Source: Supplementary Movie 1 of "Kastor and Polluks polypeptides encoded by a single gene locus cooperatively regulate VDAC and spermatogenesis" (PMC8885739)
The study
The authors study two small polypeptides, Kastor and Polluks, encoded by a mouse locus (Gm9999) previously annotated as noncoding, and the mitochondrial channel protein VDAC3. They compare sperm from wild-type mice with sperm from mice lacking Kastor, Polluks, both, or VDAC3.

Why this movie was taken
It is the wild-type member of a set of five movies, one per genotype. Mature spermatozoa were collected from the cauda epididymis of adult mice (C57BL/6J background) and filmed on an Olympus BX-53 microscope with a high-speed camera recording at 200 frames per second. Such recordings were used to measure the bending angle of the midpiece, the part of the sperm where mitochondria wrap around the flagellum. Single greyscale panel, with bright sperm on a dark background; no fluorescent marker is mentioned for this recording and the illumination mode is not stated. No clock or scale bar is visible in the frames supplied. The file contains repeated frames, so the real time per movie frame is uncertain.

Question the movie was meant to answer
How do wild-type spermatozoa move, and how does the midpiece behave during movement?

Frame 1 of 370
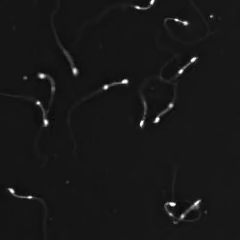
These are mature wild-type mouse spermatozoa, each built from a hook-shaped head, a midpiece and a long tapering tail. In the midpiece, mitochondria coil end to end around the axoneme and its outer dense fibres. Dynein motors spend ATP to slide the axonemal microtubules, and because the doublets are anchored, sliding becomes bending that travels tailward and pushes the cell head-first. Mouse sperm make this ATP both by respiration in the midpiece and by glycolysis along the principal piece (PMC9445201), so the mitochondrial sheath supplies part of the energy while also having to flex with the shaft. Earlier work showed that mice lacking VDAC3, a channel of the outer mitochondrial membrane, have poorly motile sperm (PMC11506323). This movie gives the normal range of midpiece bending against which the mutants can be judged.

The cells are caught in different shapes: some midpieces are nearly straight, others form a smooth arc, and one cell at the lower right is folded sharply just behind its head. This suggests that the normal midpiece is flexible and that the cells are beating out of step, although one frame cannot show motion or separate an active bend from a fixed one. Many cells carry a bright bead about one midpiece length behind the head, probably a retained cytoplasmic droplet at the midpiece–principal piece junction, common in cauda sperm. If so, it conveniently marks where the midpiece ends.

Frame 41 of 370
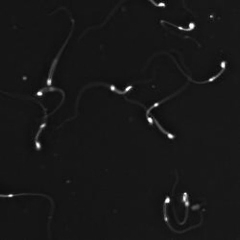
The sperm are actively beating, and their midpieces bend as part of the wave rather than acting as stiff rods. In the cell at the right, a bend just behind the droplet moves down the tail while the midpiece curves the opposite way; that new bend then passes the droplet in turn. This fits dynein activity alternating between opposing sides of the axoneme, and the cell advances more than a midpiece length head-first. The central cell's midpiece curves one way, straightens, reverses and curves back, yet the cell gains little ground, so bending alone does not guarantee progress.

The cell folded behind its head at lower right loosens and refolds twice on the same side and is opening again as the interval ends, so the fold is a beat stage, not a fixed deformity. Its neighbour goes the other way, from a straight midpiece to one tightly curled. The mitochondrial sheath must therefore accommodate large curvature changes, probably by its mitochondria shifting or deforming slightly, which is not resolved here. One cell near the upper right barely advances. Its sharp bend lies behind the droplet, in the principal piece, and its midpiece looks only about half as long as those of other cells, so it is probably tilted out of the plane; tethering is also possible.

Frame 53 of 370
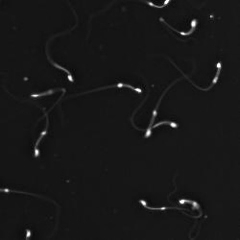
The wild-type midpieces are now reversing curvature by sending bends backward, as expected if dyneins on opposite sides of the axoneme act in turn. The cell right of centre shows this best: its midpiece curves one way, that bend passes into the principal piece as a broad loop, and an opposite bend forms behind the head. The central cell holds a U-shaped midpiece for several frames while its neighbours keep moving, so the hold is a true pause, then flips to the opposite arch while advancing roughly half a midpiece length.

At lower right, the sperm that had been folded opens, turns about a quarter turn as its midpiece briefly reverses curvature, and begins to bend in its original direction again. Its neighbour, tightly curled at the start, opens into an arc. Both changes support a compliant sheath. In the upper-right cell the midpiece itself now curves strongly beside the head, while the bend farther down its tail stays almost stationary; the cell still gains little ground, so tethering or tilt remains plausible. Normal midpieces thus bend both ways, though not equally in every cell.

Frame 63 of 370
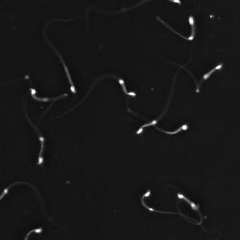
The wild-type midpieces pass through about half a bending cycle here, going from one curvature through straight to the opposite. In the cell right of centre, the midpiece arch flattens and then reverses as the older loop moves further down the principal piece, and the head advances about half a midpiece length. This is the pattern expected when dynein activity switches sides. The central cell does the same: its gentle arch shifts back to the droplet as an opposite, sharp bend forms just behind the head. A lower-right cell curls into a deep hook while its neighbour's midpiece straightens. The sheath thus tolerates strong curvature in cells out of phase with each other.

The upper-right cell's midpiece has now largely straightened, with the bend shifted to the droplet, so its sheath is not locally stiff; it still gains little ground, so tethering remains possible. The far-right cell's midpiece straightens, its head looks thinner and its tail bend narrows to a bright point, probably because the cell is rolling and part of the tail turns out of the focal plane. Measured angles could then understate its true bending.

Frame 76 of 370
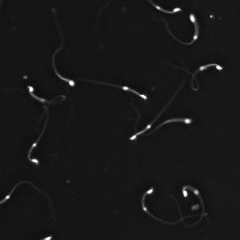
The wild-type midpieces keep reversing direction, and the bends they make run on into the principal piece. In the central cell, the sharp fold behind the head opens, straightens and ends as a slight opposite arch while the loop in its tail flattens. Its head moves forward, but partly because the folded midpiece unfolds. The cell right of centre passes through an S-shape, a new bend behind the head following the older one, as expected if dynein activity alternates across the axoneme. Meanwhile a lower-right cell and a lower-left cell curl nearly straight midpieces into hooks, so the sheath yields strongly in several cells.

The far-right cell, after its thin-headed straight phase, arches its midpiece to the side opposite its earlier strong bends, without progressing, and the bright point in its tail opens into a small loop. A half-roll about its long axis would explain all of this; a switch in the favoured bending side would explain only the arch. The upper-right cell's kink relaxes into a smooth arc behind the droplet, so it was not fixed; its nearly stationary head still suggests tethering.

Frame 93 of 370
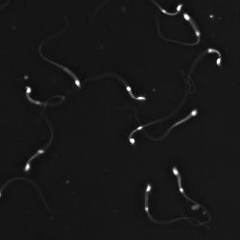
The wild-type midpieces appear to hold a bend and then release it quickly, rather than changing curvature at a constant rate. The hooked lower-left and lower-right cells keep their folds for the first part of the interval, then open to nearly straight and swing their heads outward. The cell right of centre reverses its midpiece over that same early period, so time was passing and the hold is real, not just repeated frames. The release probably comes from dyneins switching sides, with elastic recoil from the outer dense fibres helping; this movie cannot separate the two.

The cell right of centre then passes its new bend into the principal piece while its midpiece straightens, a clear tailward wave. The lower-right neighbour first tightens and then opens, and the far-right cell curls its arch into a hook, so normal sheaths comply in both phases. The upper-right cell straightens its midpiece as the bend behind its droplet sharpens, still with little progress.

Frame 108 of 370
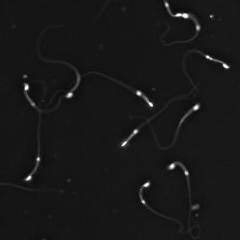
The wild-type midpieces keep alternating between curved and straight, and the cell right of centre shows a bend start there and move out. Its nearly straight midpiece curves at its tailward end, the bend deepens and runs into the principal piece, and the midpiece then takes the opposite curvature, consistent with dynein activity switching sides. Its head gains little ground.

Hold and release recurs in the hooked left-hand cell, which keeps its fold while others change, then opens within the last few frames. The far-right hook opens earlier and stays nearly straight, while both lower-right cells curl their midpieces. Flexibility is thus reversible across cells.

The cell just below centre also straightens, but its head then narrows, probably by rolling edge-on. Because a mouse sperm's flat head lies roughly in its beat plane, some of that lasting straightness may be bending hidden along the line of sight. The upper-right cell arches its midpiece around an almost fixed head. A second sperm's head now comes up against it, but that head had stalled before they met, so contact is not the original cause.

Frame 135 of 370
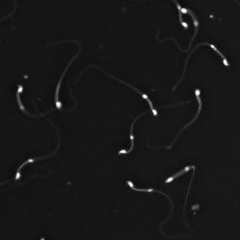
The wild-type sperm again release tightly bent midpieces, and here the bend can be followed out of the mitochondrial sheath. In the right-hand cell of the lower pair, the midpiece tightens into a hook and holds; then it straightens while a sharp bend appears just beyond the droplet, so curvature passed into the principal piece. Its neighbour also holds, opens, briefly arches the opposite way, and then re-bends in the original direction behind the head, swinging the head widely. Such fast reversal fits alternating dynein activity, probably aided by elastic recoil.

The cell just below centre, which stayed straight while edge-on, now shows a broader head and a deepening hook, and this hook points to the side opposite its earlier ones. A half-roll would produce exactly this mirror image. In other mouse sperm, the flagellum also looks straight as the head passes edge-on during a roll (PMC4354980). The cell right of centre sends successive opposite bends tailward and advances over half a midpiece length.

At upper right, a second sperm's head separates from the nearly stationary one it had abutted, so their contact was brief.

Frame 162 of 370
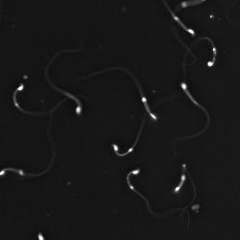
The beat now repeats clearly enough to show rhythm, and it differs between the wild-type cells. The right-hand cell of the lower pair runs about one full cycle: its straight midpiece curls into a tight hook, holds, then opens as a sharp bend again appears just beyond the droplet. Its midpiece ends up looking little more than half its earlier length, so the cell has probably tilted. Over the same frames, the cell right of centre sends one bend down its tail and starts another on the same side sooner, so it cycles faster. The central cell also swings its head into a held bend, then releases it.

The cell just below centre and the lower-pair neighbour relax only partly and re-bend the same way, without visibly reversing. This suggests a biased beat, probably from uneven dynein activity across the axoneme; rolling could hide some reversal. The sheath follows either pattern.

The nearly stationary upper-right cell swings out of the field, so permanent tethering is unlikely. It had stalled before its neighbour touched it, so a loose, reversible attachment to the glass is more likely than that contact.

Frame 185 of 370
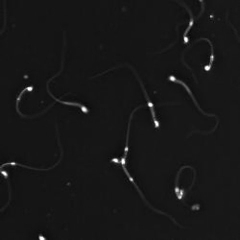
The wild-type midpiece is bending to both sides here, and the cell just below centre completes a full but lopsided alternation. Its deep hook opens, the midpiece arches slightly the opposite way, and it then re-hooks in the original direction while the opposite bend travels past the droplet and far down the tail. This fits dynein activity switching sides, with a bias toward one of them. The lower-pair neighbour only opens to straight and re-hooks the same way, so a bias is likely there too.

The central cell also reverses slightly, holds a sharp bend behind its head, then releases it quickly. The cell right of centre sends a loop tailward and advances over half a midpiece length.

The right-hand cell of the lower pair first curls its short-looking midpiece to the side opposite its last hook. The head and midpiece then collapse into a cluster of bright points as the tail loop widens. The midpiece has probably folded tightly or tilted out of focus; its angle cannot be read reliably.

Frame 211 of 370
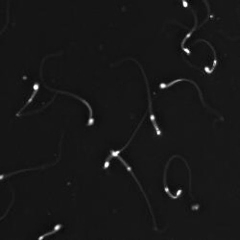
The wild-type sheath recovers from very tight folding. In the right-hand lower cell, the cluster of bright points opens into a U and then a nearly straight midpiece, before curling again the same way. This favours a tight fold over simple loss of focus. The midpiece does not reverse in these frames and the tail stays looped, so this cell's beat is probably biased to one side.

The central cell instead arches slightly one way, reverses into a sharp bend behind the head, then straightens quickly and ends over half a midpiece length ahead. This fits dyneins switching sides, with elastic recoil possibly speeding the release. Its head narrows as it straightens, so it may also be rolling.

Below centre, two sperm with heads close together change in step: one unhooks as the other curls, both largely hold, and then the first re-bends while the second opens. Contact may couple them mechanically, though coincidence is possible. If so, part of their bending is imposed from outside. The left-hand cell keeps its midpiece fairly straight while a bend already present well behind it sharpens almost in place, so curvature in the principal piece does not always move on with each beat.

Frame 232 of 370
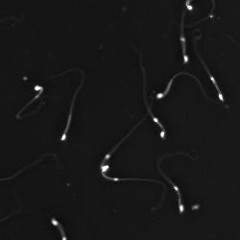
The wild-type midpieces again hold a bend and then release it abruptly. The right-hand lower cell keeps its U-fold through more than half the interval, then snaps straight and arches slightly the opposite way, while its original bend now lies in the principal piece; its beat is biased, not one-sided. The upper-right cell holds its hook longer and straightens only at the end, consistent with each cell timing its own dynein switching.

The central cell, which had hooked strongly to one side in every beat so far, stays almost straight for most of the interval and then curves toward the other side. A half-roll would explain this better than a sudden loss of bending, because its head had just narrowed.

The cell left of centre shows smoother transmission: a deep bend passes steadily tailward as its midpiece straightens. The far-right cell unhooks early, then stays straight and moves ahead as its tail loop shifts distally.

Below centre, the paired heads stay together, yet one midpiece reverses while the other remains nearly straight, so any coupling is loose. The left-hand cell re-hooks around a stationary tail bend, which is either a kink or a very slowly moving bend.

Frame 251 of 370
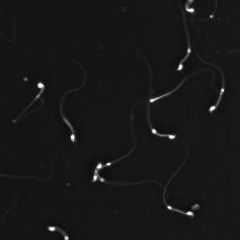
The wild-type midpieces are feeding alternating bends into the tail, and in the lower-right cell this comes with clear progress. Its midpiece arch reverses, the new bend passes the droplet, and the droplet advances about one midpiece length. The far-right cell likewise curls its straight midpiece into a hook, then carries that bend tailward, as expected if dynein activity switches sides.

The central cell deepens the bend it has just begun and holds it for about half the interval, then straightens and arches more weakly the opposite way within a few frames. Its stronger bend now falls on the side opposite to that of all its earlier beats, as a half-roll of an uneven beat would make it appear. Meanwhile the upper-right cell swings both ways and returns close to an earlier posture, so these cells beat at different rates.

Below centre, the paired heads slide past each other and their midpieces cross, arguing against firm attachment. The left-hand cell's tail bend now lies farther from its head and is sharper, so it is probably a slowly moving bend rather than a fixed kink, although tilt could alter its apparent position.

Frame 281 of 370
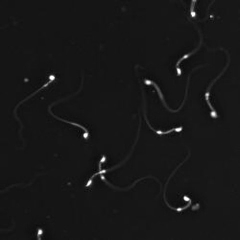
The central wild-type sperm completes about one whole bending cycle here: its midpiece arc flattens, reverses into a sharp hook behind the head, then opens and returns to its original curvature. The cell advances only about a quarter of a midpiece length for that cycle. Left of centre, a bend that deepens behind the head travels well into the principal piece, and an opposite bend then starts in its place. The cell just above the central one likewise leaves a U-shaped loop in its tail while its midpiece curves the other way. All three fit alternating dynein activity.

The lower-right cell instead hooks, opens nearly straight and hooks again on the same side, a biased phase in which its head gains little ground.

The left-hand cell's sharp tail bend opens into a broad curve, further evidence against a fixed kink. Below centre, the paired heads end about a midpiece length apart, so any earlier contact was probably transient.

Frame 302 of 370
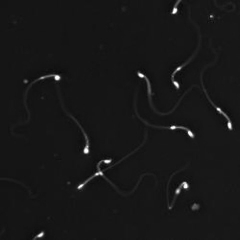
The central wild-type sperm runs about one and a half beats here: its midpiece reverses, swings back, and reverses again to the same arch. Each beat takes only about half to two-thirds as many frames as the one before this interval, with shallower bends, yet carries the droplet forward nearly half a midpiece length, so faster, shallower beats can propel at least as well as slow, deep ones. The far-right sperm reverses at a similar pace, whereas the upper-right one opens its hook and slowly re-hooks on the same side, yet still advances. A one-sided beat therefore does not by itself prevent progress.

The cell just above the central one beats more slowly. Its midpiece flattens, curves the opposite way and returns to its starting shape as the opposite bend becomes a U-shaped loop in the principal piece.

The lower-right sperm now bends to both sides: its hook opens, leaving a sharp same-sense bend beyond the droplet, and a new hook then forms on the opposite side. Dynein activity has probably switched sides, with the sheath complying in both directions.

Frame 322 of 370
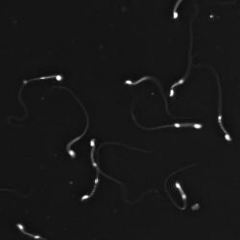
The wild-type sperm keep sending alternating bends tailward, but a complete beat does not always give a fixed advance. The central cell's arched midpiece straightens, reverses, stays reversed for several frames, then swings back to the original arch and straightens; its droplet has hardly advanced when the arch returns, in contrast to the beats just before.

Left of centre, the midpiece bend becomes a wide tail loop while an opposite bend forms behind the head, as expected if dynein activity switches sides. The cell just above the central one shows the same sequence, but its head narrows and rebroadens midway, so rolling probably hides some bending. The upper-right cell opens and re-hooks on the same side yet gains over half a midpiece length, again showing that a one-sided beat can propel.

The left-hand cell barely moves, and its sharp tail corner now overlies a stationary particle. The tail might be catching on it, or merely crossing it.

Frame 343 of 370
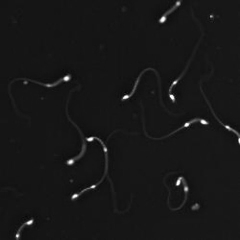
The wild-type midpieces again switch sides, and the cell left of centre shows the half-beat in full. It keeps its hook at first, then opens, passes through straight and curves the opposite way, swinging its head across as the older bend travels down the principal piece. This order fits dynein activity switching sides within a compliant mitochondrial sheath.

The left-hand cell hooks, then opens to a slight opposite curve and moves ahead by nearly half a midpiece length. Its tail now runs smoothly past the particle, which stays put, so the sharp corner was probably a crossing, not a catch. The central cell bends sharply close to its droplet, then reverses into an arch and also advances about half a midpiece length.

At lower right, a nearly straight midpiece curls late into a hook. Its tail is bent in the same sense, leaving the sperm almost ring-shaped with little progress; same-sided bending along the flagellum probably turns the cell instead of driving it forward.

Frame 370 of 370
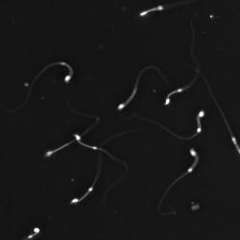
The wild-type midpieces finish as they began, bending strongly, releasing and usually reversing. The central cell deepens its arch, straightens and bends the opposite way; that new bend tightens at the droplet and passes into the principal piece as the droplet advances over half a midpiece length. The upper-right cell holds its hook for half the interval, then straightens. An opposite bend forms around its droplet and a fresh hook appears behind the head, fitting a rapid sequence of dynein switches probably helped by elastic recoil. The left-hand cell flips to a deep opposite hook.

At lower right, the ring-shaped sperm springs straight and re-bends on the same side as its tail loop unrolls, advancing about one midpiece length. The ring was therefore only a brief phase, not the lasting turning posture my last note implied.

Overall, the normal mitochondrial sheath yields reversibly to large bends, although individual cells differ in bias, timing and progress. Whether Kastor, Polluks or VDAC3 is needed for this requires the mutant movies.

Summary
Mature wild-type sperm swim by turning dynein-driven microtubule sliding into bends that travel tailward. The mitochondrial sheath bends along with the axoneme it surrounds. At frame 1 the cells show different midpiece shapes, and by frame 41 they are clearly beating out of step. From frames 53 to 108, midpieces curve, straighten and often reverse as older bends run into the principal piece, as expected if dyneins on opposite sides act in turn. The beat is uneven: in the central cell the stronger bend reaches roughly 90–100 degrees and the opposite one only about 30. Three cells swap their stronger side after a spell of straight midpiece and narrow head (far-right near frames 57–70, just below centre near 103–115, central near 207–222), which half-rolls would explain. Several cells hold a hook and then release it abruptly (frames 76–93 and 211–232). One lower-right midpiece folds into a tight cluster by frame 185, reopens by 211 and reverses slightly by 232. Progress varies: the central cell gains about a quarter of a midpiece length in a slow beat (251–281), nearly half in faster ones (281–302), then hardly any in the beat before 322. A lower-right cell is almost ring-shaped at 343 but has unrolled and advanced by 370.

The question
This movie answers the question clearly in qualitative terms and partly in quantitative terms. Wild-type sperm beat actively, and most advance head-first, unevenly. Their midpieces are flexible: they bend strongly, straighten, often reverse weakly and pass curvature into the principal piece. Some cells mostly re-bend on one side. Frames 53–76, 162–185, 251–281 and 343–370 show this best. Frames 185–232 show recovery from extreme folding, so such shapes need not be permanent defects. One frame in five is a repeat, leaving 296 distinct frames. If these are consecutive exposures at 200 per second, the movie covers about 1.5 seconds and the central cell's first beats, about 21 distinct frames each, run at roughly 9–10 per second, near the 8.7 per second reported for mouse sperm in bicarbonate medium (PMC4354980). The file does not prove that timing, and without a scale absolute speed cannot be given. Rolling and tilt distort projected angles. The movie alone cannot show whether Kastor, Polluks or VDAC3 is needed.

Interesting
First, some midpieces hold a hook and release it quickly. This could mean that dynein switching needs a curvature or force threshold, as a model with hysteresis in curvature control supposes (PMC10063217), with elastic recoil speeding release. I am fairly confident of the pattern, but not of its cause. Curvature tracking from the original high-speed recordings, then ATP titration in demembranated sperm, could test this.

Second, an uneven beat seems to flip sides when a cell rolls, so an apparent reversal need not be a dynein switch. Other mouse sperm roll in step with the beat, letting an asymmetric beat make a straight path (PMC4354980). Confidence is moderate, because the hook of the head is too small here to prove orientation. Three-dimensional tracking would help, and signed midpiece angles should be read with head orientation.

Third, many cells carry a bright probable cytoplasmic droplet, while the left-hand cell and those left of centre and just above the central one show no distinct one, and some of these bend more smoothly or slowly. Droplets might alter local stiffness, or mark different maturation. Confidence is low: few cells were compared, and focus may differ. A droplet stain with matched curvature measurements, before and after shedding, could test it.

